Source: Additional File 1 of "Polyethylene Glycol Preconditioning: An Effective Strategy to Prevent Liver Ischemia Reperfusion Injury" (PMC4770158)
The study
The authors inject polyethylene glycol of 35 kDa (PEG 35) into the vein of male Sprague Dawley rats 10 min before clamping the blood supply to about 70% of the liver, then release the clamp, and test what the pretreatment does to the liver.

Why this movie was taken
To follow the injected polymer itself. PEG 35 was coupled to fluorescein (PEG-FITC, green). Blue is most likely Hoechst 33342, which labels nuclei. The methods also list Evans Blue (red, plasma albumin) and Rhodamine 123 (mitochondrial potential), but the caption names only the green label. The liver of a living, anaesthetised rat was imaged by two-photon intravital microscopy (800 nm excitation, 25x water objective, resonant scanner) after one hour of ischemia and one hour of reperfusion. Single panel, 720 by 720 pixels; no clock or scale bar is visible in the frames supplied, and the frame interval and PEG-FITC dose are not stated.

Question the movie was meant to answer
Where, if anywhere, is the labelled PEG found in the liver tissue at this time point?

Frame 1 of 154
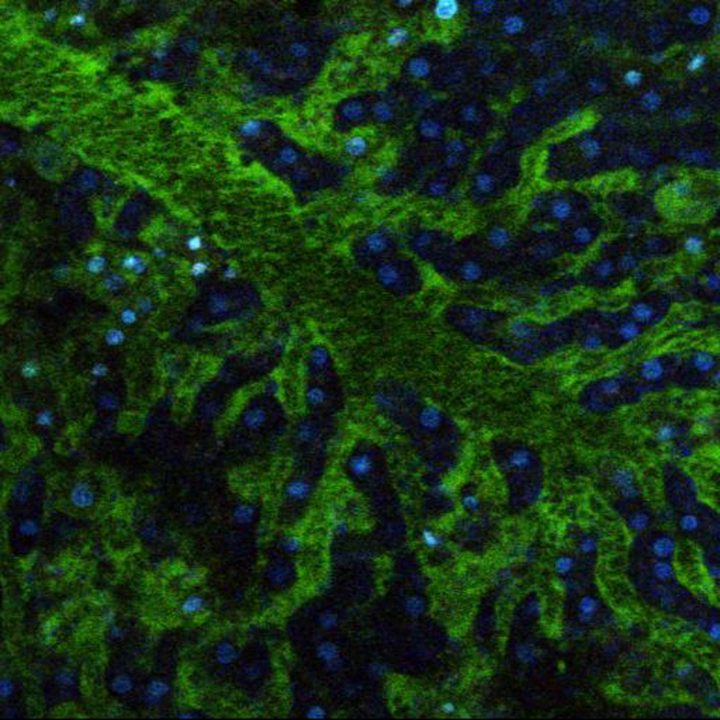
This is the living rat liver, where plates of hepatocytes are separated by sinusoids, capillaries lined by fenestrated endothelium. Portal and arterial blood normally percolates through them to a hepatic venule, while plasma crosses the fenestrae into the space of Disse and bathes the hepatocytes. Clamping starves the cells of oxygen, and reperfusion adds oxidative and inflammatory injury to endothelium and hepatocytes. The movie asks where PEG-FITC, injected before the clamp, now resides.

An hour into reperfusion, the polymer is still largely in the vascular space: it fills a broad vessel, probably a venule because sinusoids join it, and outlines the branching sinusoids. The fine streaks in the lumen probably come from blood cells that exclude the polymer, though one frame cannot prove flow. Signal is stronger along many sinusoid margins, which could mean polymer on the endothelium or in the space of Disse, or simply a cell-poor plasma layer at the wall.

Most hepatocytes, some with two nuclei, exclude PEG-FITC. A few rounded cells contain it, and hazy patches blur the plate borders, suggesting uptake or leaky membranes. Scattered small, intensely Hoechst-stained nuclei may be condensed nuclei of injured cells, or leukocytes and other non-parenchymal cells.

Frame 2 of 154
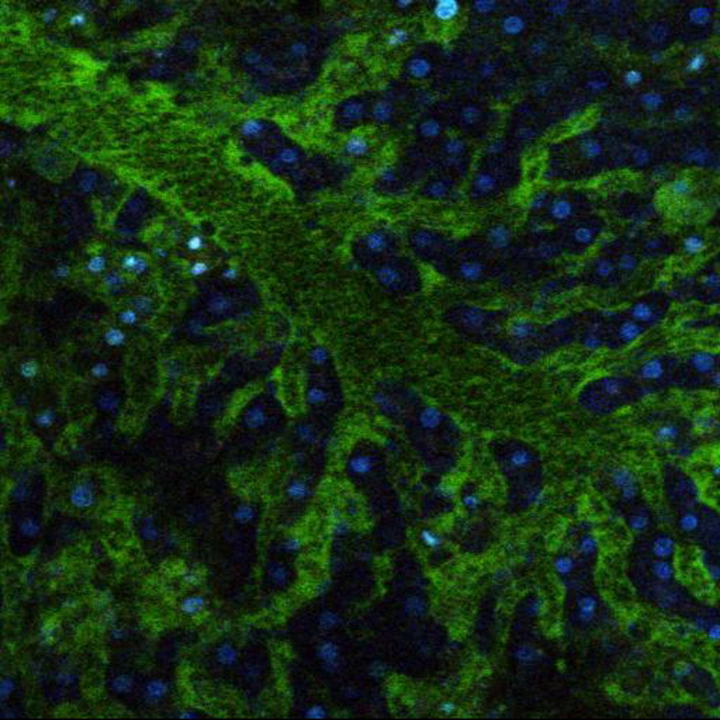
The blood appears to be moving while the tissue around it stays still. Between these two frames the hepatocyte plates and their nuclei hold position, but the mottled PEG-FITC pattern inside the venule and several sinusoids is rearranged. That is what passing red cells would do as they displace labelled plasma, so these vessels are probably perfused after an hour of reperfusion. Scanner noise adds to the mottling, and two frames with no known interval give neither flow direction nor speed.

The thin PEG-FITC line along part of the venule wall persists while the lumen changes, which fits polymer at the endothelium, although a cell-poor plasma layer would look similar. The hepatocytes that excluded the polymer still do, and the rounded labelled cell remains filled, so there is no visible new uptake. The intensely Hoechst-stained nuclei also stay put: they belong to resident, adherent or dying cells rather than free-flowing leukocytes.

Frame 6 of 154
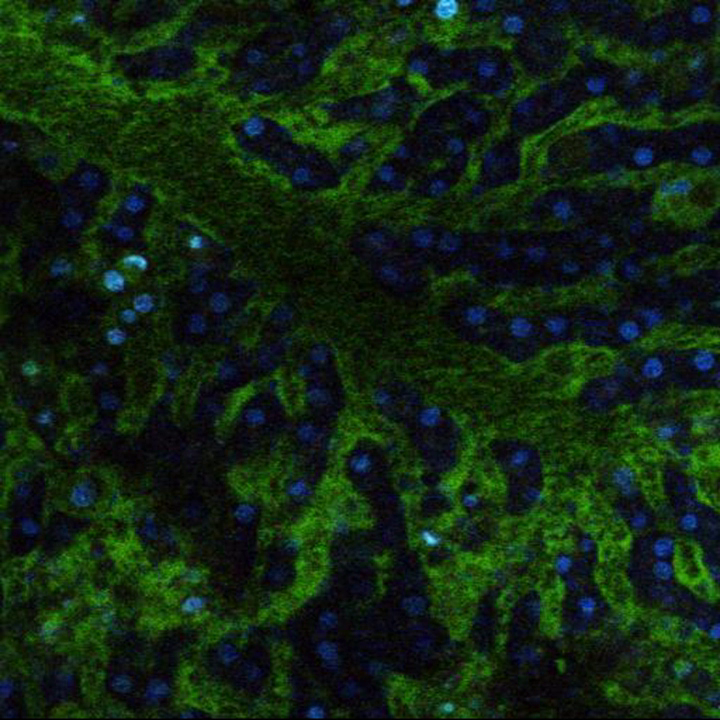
The liver has most likely shifted in depth here, rather than its cells rearranging. Hepatocyte nuclei appear and vanish together across the venule and its adjoining plates by this frame, while the cells above and below that band stay in place. Breathing or a pulse moving the organ during a line-by-line scan would do this. The dimmer venule and the broken PEG-FITC line at its wall therefore cannot be read as polymer clearance.

The new plane still shows hepatocyte cords largely excluding the polymer. Several sinusoids have labelled margins around darker centres, strengthening the case for polymer at or near the endothelium, though central red cells could produce the same profile. The rounded labelled cell now shows an unlabelled pocket beside its Hoechst-stained nucleus, so its polymer is not uniform. Near the venule, one of a cluster of strongly Hoechst-stained nuclei is crescent-shaped: possibly a curved endothelial or Kupffer nucleus, or apoptotic chromatin. It came into view with the depth change, so it is not evidence of new death or recruitment.

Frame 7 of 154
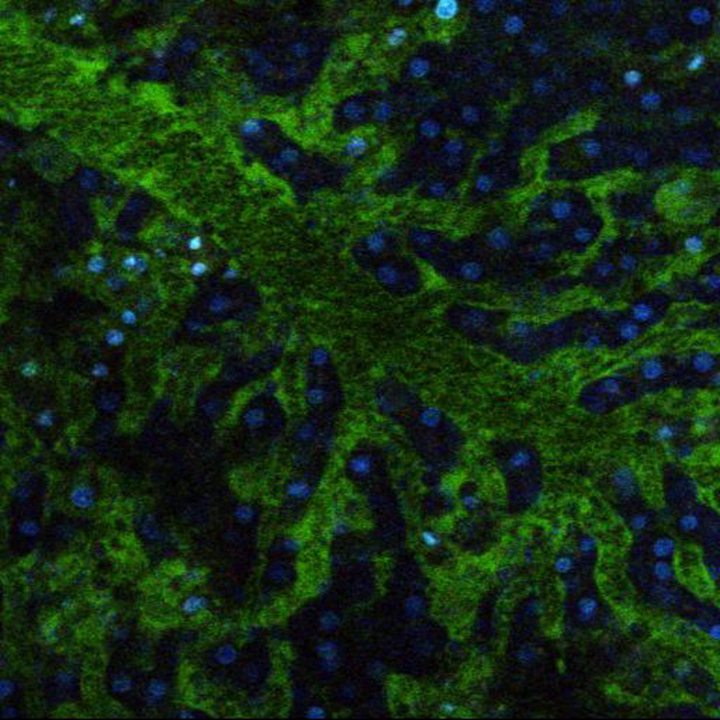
The liver has most likely settled back to its resting depth after the brief movement. Hepatocyte nuclei around the venule and in the plates beside it return to their earlier places together, and cords farther below never left theirs. The venule's PEG-FITC signal and stronger margins recover within one frame, supporting a depth change over loss of polymer in the previous frame. Polymer remains in the vascular space; the margin could be endothelium-associated or red-cell-poor plasma.

The crescent-shaped nucleus is gone, and the second very bright, compact nucleus is back beside its partner near the venule wall, where both lay in the first frames. Lower members of that cluster have not moved, so the crescent belongs to a different layer of one cell group, and neither arriving leukocytes nor fresh apoptosis is shown.

The rounded labelled cell again looks more evenly filled; its clear pocket was seen only at the other depth. Such diffuse label would fit entry through a damaged membrane better than uptake into discrete endosomes, but this remains a guess. Neighbouring hepatocytes still largely exclude the polymer.

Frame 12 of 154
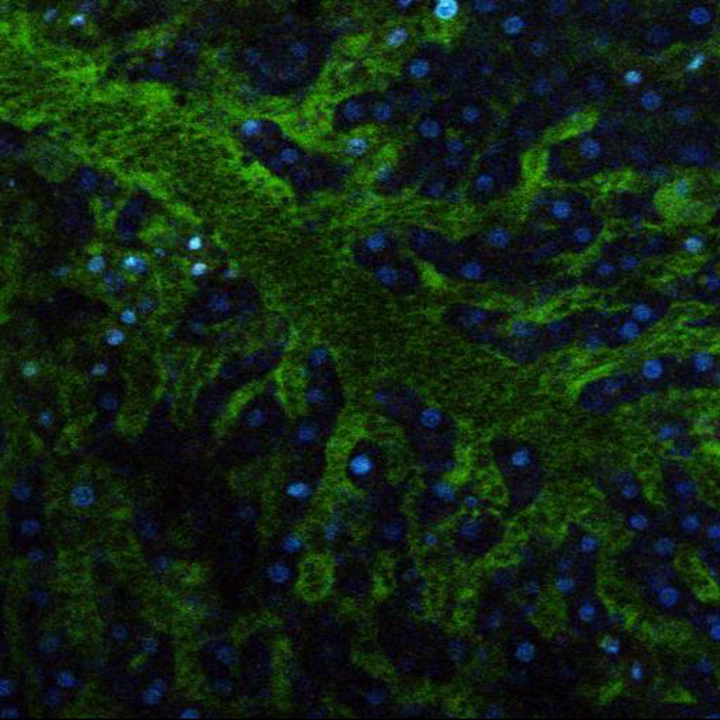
The liver holds nearly still for most of this interval, then probably takes another breath-driven shift. Only the lower half of the tissue jumps to a different depth: hepatocyte nuclei there are exchanged together at the last frame, while the upper plates, the venule's upper wall and the bright nuclear cluster beside it stay put. The earlier disturbance was brief too, which fits intermittent organ movement, although two episodes do not establish a rhythm.

The fainter PEG-FITC in the lower sinusoids therefore mainly reflects a new plane, not clearance. That plane cuts one sinusoid as a closed ring, with polymer stronger around its margin than in its centre. Label at the endothelium or in the space of Disse would produce this, but so would a red-cell core inside labelled plasma.

A flattened, intensely Hoechst-stained nucleus drops out and other bright ones appear elsewhere, so neither loss nor recruitment of cells is shown. The rounded cell stays labelled and most hepatocytes still exclude the polymer.

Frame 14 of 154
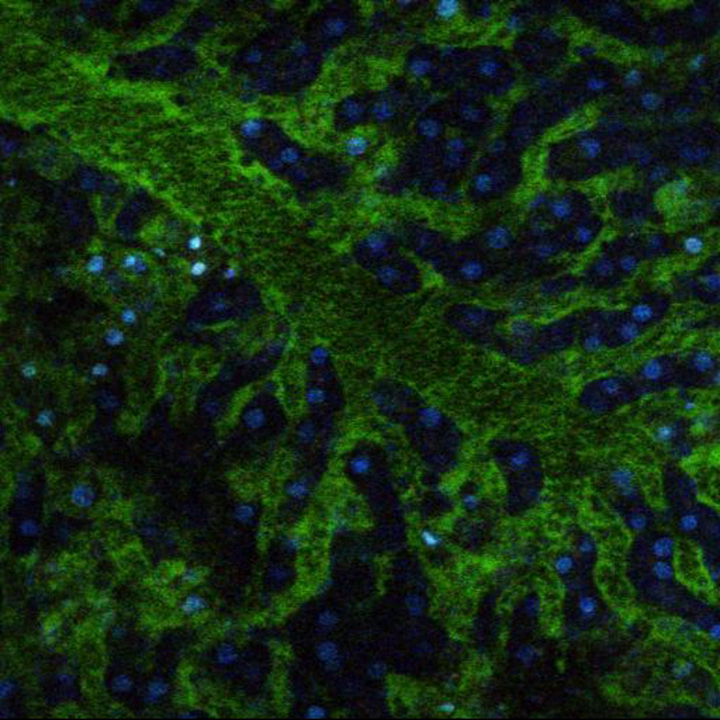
The liver has most likely settled back after the breath-driven shift. Its lower plates return to the depth they had before, with hepatocyte nuclei and labelled sinusoids in their earlier places, while only the uppermost plates, which the line-by-line scan reaches first, still show another layer. PEG-FITC strengthens in the lower sinusoids as the nuclei return, supporting the reading that the previous dimming was not clearance. Where one sinusoid appeared as a closed ring, a long labelled channel runs on again, so the ring was probably a cut through a different level of the sinusoid network.

Several sinusoids beyond the venule show small unlabelled spots inside labelled plasma, probably red cells that exclude the polymer. In a looped sinusoid, label stays strongest where it borders the hepatocytes in both planes. Polymer on the endothelium or in the space of Disse would fit, but a cell-poor plasma layer remains possible.

The elongated, intensely Hoechst-stained nucleus against a sinusoid, which had dropped out, is back in its place; it could belong to a lining cell or leukocyte, and its return does not show arrival. The bright cluster and rounded labelled cell persist, and most hepatocytes still exclude PEG-FITC.

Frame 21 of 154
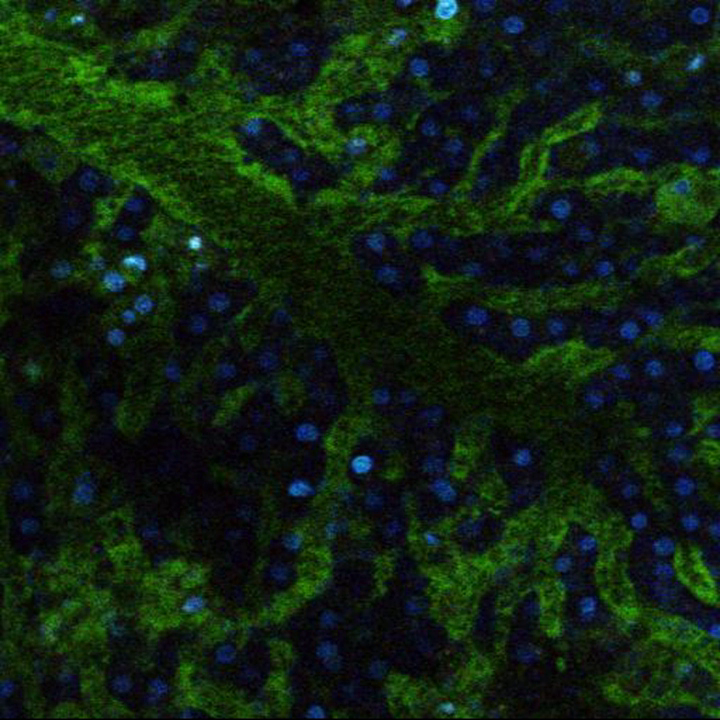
The liver holds still for most of this interval, then probably takes another breath-driven shift that carries the venule and neighbouring plates to a new depth in a single frame. Hepatocyte nuclei there are exchanged together, while the lowest cords keep theirs. This third brief disturbance strengthens the case for recurrent organ movement.

In the new plane the venule's core loses much of its PEG-FITC signal, yet its upper margin stays labelled and hepatocyte nuclei nearby remain bright. Clearance would not be this abrupt or local; more blood in the light path, absorbing and scattering the signal, could dim the core. One sinusoid now shows two labelled edges around a darker centre, again fitting polymer at the endothelium or in the space of Disse, without excluding marginal plasma.

One of the two compact nuclei at the venule wall nearly disappears and other nuclei brighten, so neither death nor recruitment is shown. The rounded cell remains diffusely labelled; most hepatocytes still exclude the polymer.

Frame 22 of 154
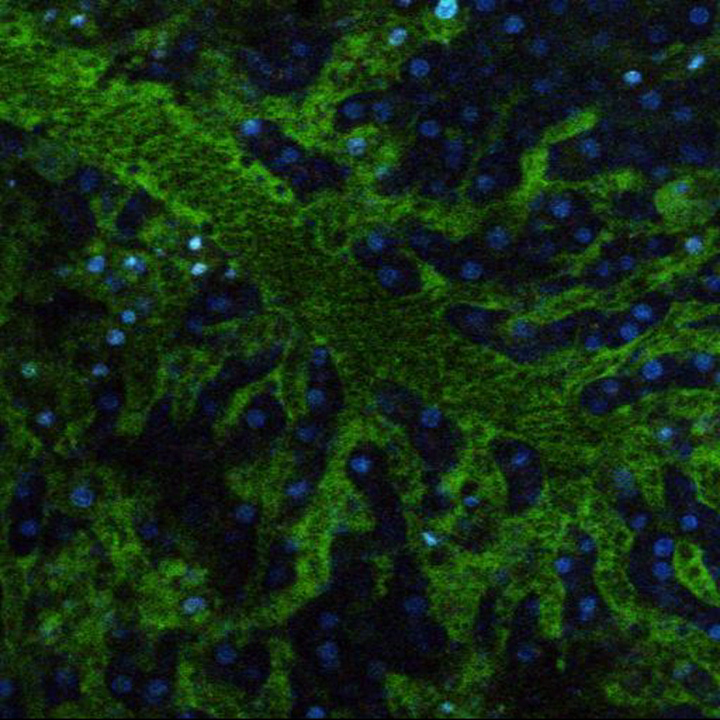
The liver most likely settles back after the breath-driven shift, and the return exposes how the sinusoids feed into the venule. Hepatocyte nuclei around it are exchanged together while the lowest cords keep theirs, and PEG-FITC recovers in the venule core within one frame, so the earlier dimming was not clearance. Labelled channels now fan between plate ends and merge with the lumen, their fine streaks lying along the channels. That fits blood draining into a central venule, although the frames do not show flow direction.

One sinusoid that had two labelled edges now looks almost evenly filled. The plane may be grazing its wall, or labelled plasma may fill its lumen, so the edge pattern alone does not establish binding to endothelium.

Plates beside the venule exclude the polymer with crisp borders, arguing against general leakage into hepatocytes there. The rounded cell remains labelled. The second compact nucleus at the venule wall is back, confirming that it had left the plane, not died or departed.

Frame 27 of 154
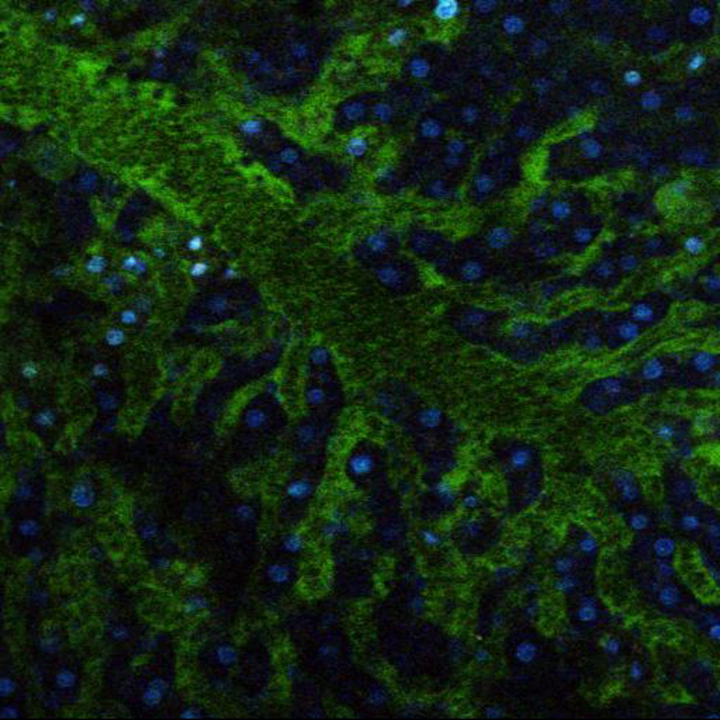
Blood cells are probably still passing through the sinusoids, even while the liver holds its depth, but not all of the label moves with them. For most of this interval the hepatocyte nuclei stay fixed, yet the small unlabelled spots in the venule and in the sinusoids beyond it rearrange, as red cells displacing plasma would. The hazy patches between the upper plates and in the lower tissue away from the venule instead keep the same grain throughout, so their PEG-FITC is not in flowing plasma. It could sit in stagnant sinusoids, in leaky injured tissue, or in cells that took it up. Non-perfused sinusoids are a known feature of reperfused liver: about 29% after longer ischemia in mice (PMC9808741).

The looped sinusoid keeps its PEG-FITC margin as its interior changes. Chance red-cell positions therefore explain that margin less well, leaving polymer at the endothelium or in the space of Disse, or a persistent cell-poor plasma layer.

At the last frame the lower plates exchange nuclei together while the upper plates keep theirs, probably another breath-driven shift. The weaker label there and the dimmed elongated nucleus thus reflect depth, not clearance or departure. A compact labelled patch persists between plates near the venule, perhaps a Kupffer cell that took up polymer, though pooled plasma is possible. Most hepatocytes still exclude PEG-FITC.

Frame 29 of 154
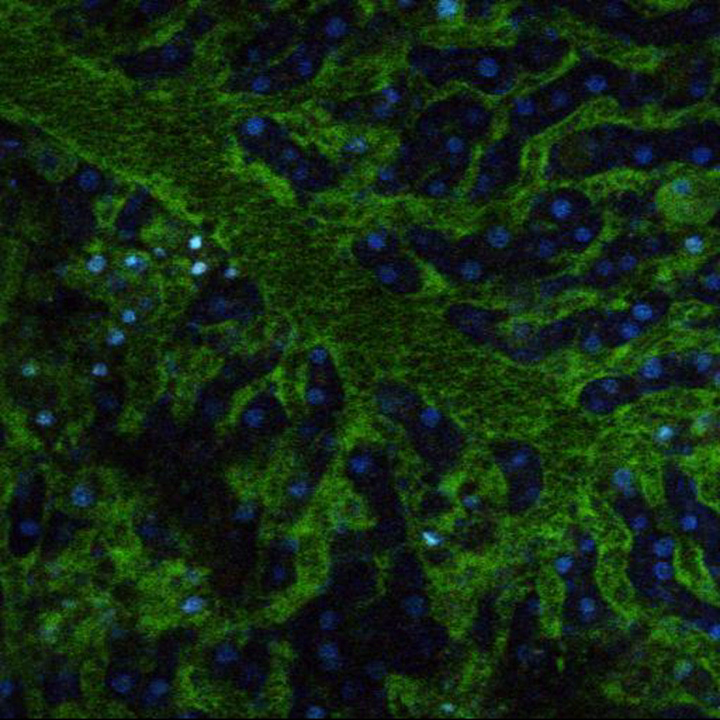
The liver is probably finishing the same breath-driven shift. The lower plates are already back at their resting depth, and the elongated nucleus brightens where it was before, confirming that its cell never left. The upper plates, scanned first, still show another layer, with their hepatocyte nuclei exchanged together, while the middle of the venule and the bright nuclear cluster beside it hold their places.

That layer gives the clearest view yet of the upper plates, where hepatocytes exclude PEG-FITC with crisp borders. A sinusoid there that looked solidly filled now has two labelled edges around a darker centre. The upper venule lumen also dims and evens out, yet its wall line persists. Together these favour polymer concentrated along the vessel margin, at the endothelium or in the space of Disse, although red cells in the lumen with marginal plasma could still do this.

The compact patch between plates now looks more continuous with a sinusoid, which weakens my Kupffer cell suggestion and favours plasma. The rounded cell remains diffusely labelled.

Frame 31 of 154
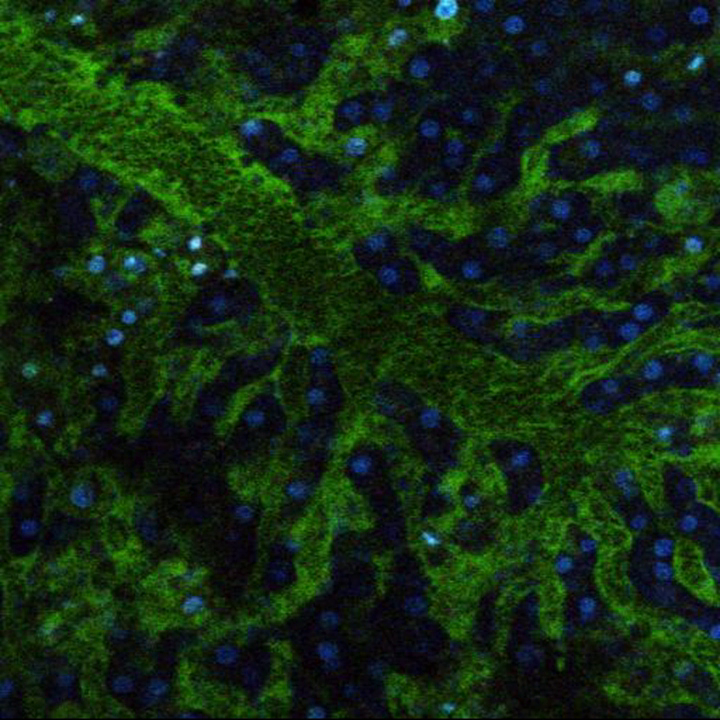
The liver has probably returned to its resting depth, the upper plates being the last to settle. Hepatocyte nuclei there go back to their earlier places together, while the lower cords and the bright cluster beside the venule keep theirs. The upper venule's stronger PEG-FITC is therefore the old depth restored, not fresh polymer arriving.

Both walls of the upper venule again carry the labelled band seen before the shift, about as wide as a hepatocyte nucleus in places. Endothelium is much thinner than that, so cell-poor plasma probably contributes, unless the plane cuts the wall obliquely. This weakens my previous leaning toward polymer held at the endothelium or in the space of Disse. A small round unlabelled spot at the edge of one band was there before the shift too and carries no Hoechst signal of its own. A fixed spot without a nucleus could be a stuck red cell, or a lipid droplet or vacuole in a wall cell, rather than a passing red cell.

Where sinusoids meet the venule farther along, fine labelled streaks run between the plates into the lumen, fitting plasma drawn out between red cells. The rounded cell stays labelled but looks patchier, which makes simple diffuse filling less certain. Most hepatocytes still exclude the polymer.

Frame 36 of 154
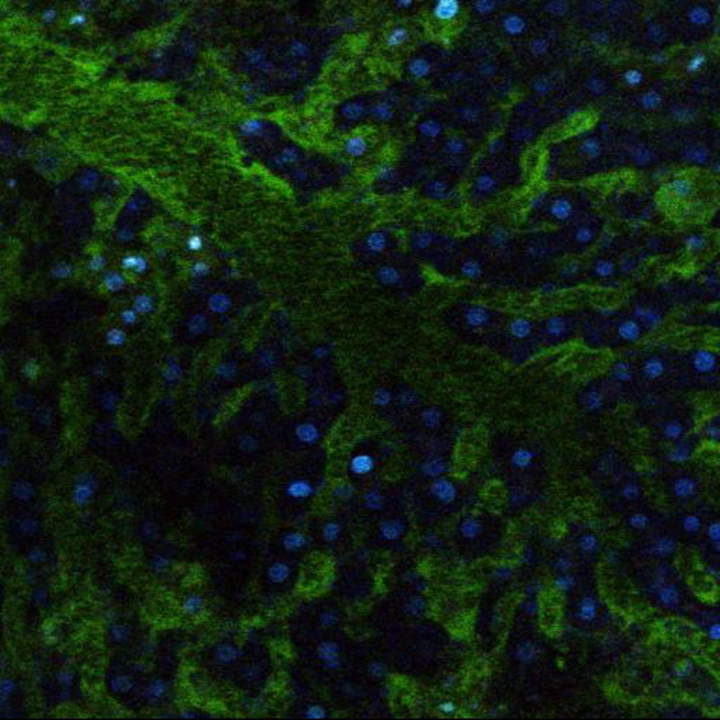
The liver keeps its depth through most of this interval, then probably takes another breath-driven shift that carries the venule's middle and the plates below it to a new layer. Hepatocyte nuclei there are exchanged together, while the uppermost plates and lowest cords largely keep theirs, so the abrupt PEG-FITC dimming is not clearance. Sinusoids that ran as channels are now cut as short, separate profiles, and the elongated bright nucleus leaves the plane.

Where one sinusoid opens into the venule, a streaked, labelled fan fades into a darker lumen. Capillaries generally carry fewer red cells per volume of plasma than larger vessels, so more red cells in the venule could dilute and absorb the label.

One hepatocyte nucleus becomes very bright inside an unlabelled cell, so strong Hoechst signal need not mean condensation; depth or ploidy may contribute. The rounded cell looks more evenly filled again, making its earlier patchiness weak evidence against diffuse filling.

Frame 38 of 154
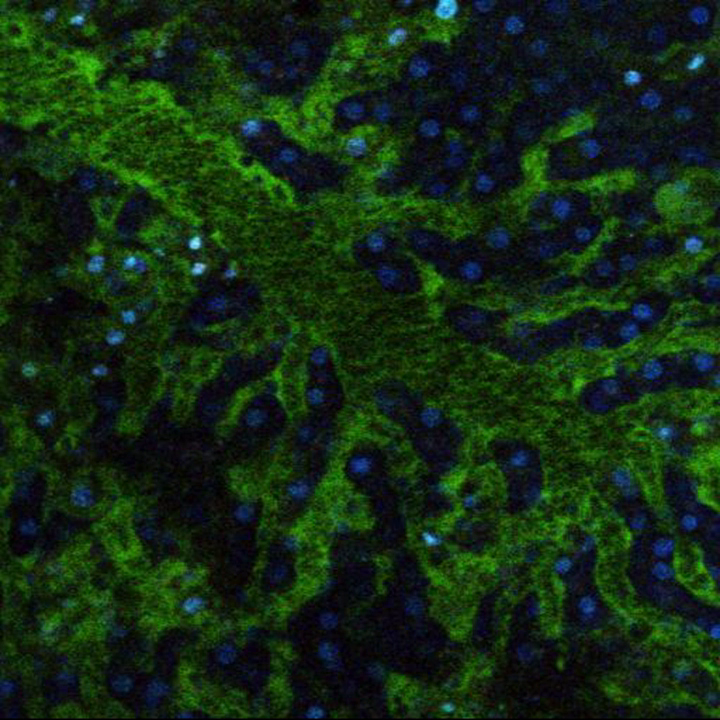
The liver has probably settled back from the breath-driven shift, reopening the plane where sinusoids drain into the venule. Hepatocyte nuclei beside and below the venule are exchanged together while the upper plates keep theirs, and PEG-FITC returns to the lower venule and sinusoids, so the previous dimming was depth, not clearance. Labelled channels now meet the lumen from both sides between blunt plate ends, again fitting a central venule.

Several of those plate ends border the lumen without a bright labelled rim, while one nearby sinusoid keeps two thin labelled edges. Polymer coating all endothelium evenly would not predict this. Uneven plasma layers fit better, although the angle of the cut or local retention in the sinusoids could contribute.

The hepatocyte nucleus that was very bright is now ordinary in the same place, so its brightness was probably depth-dependent. The elongated bright nucleus returns, ruling out departure. The rounded cell remains labelled, and most hepatocytes exclude PEG-FITC.

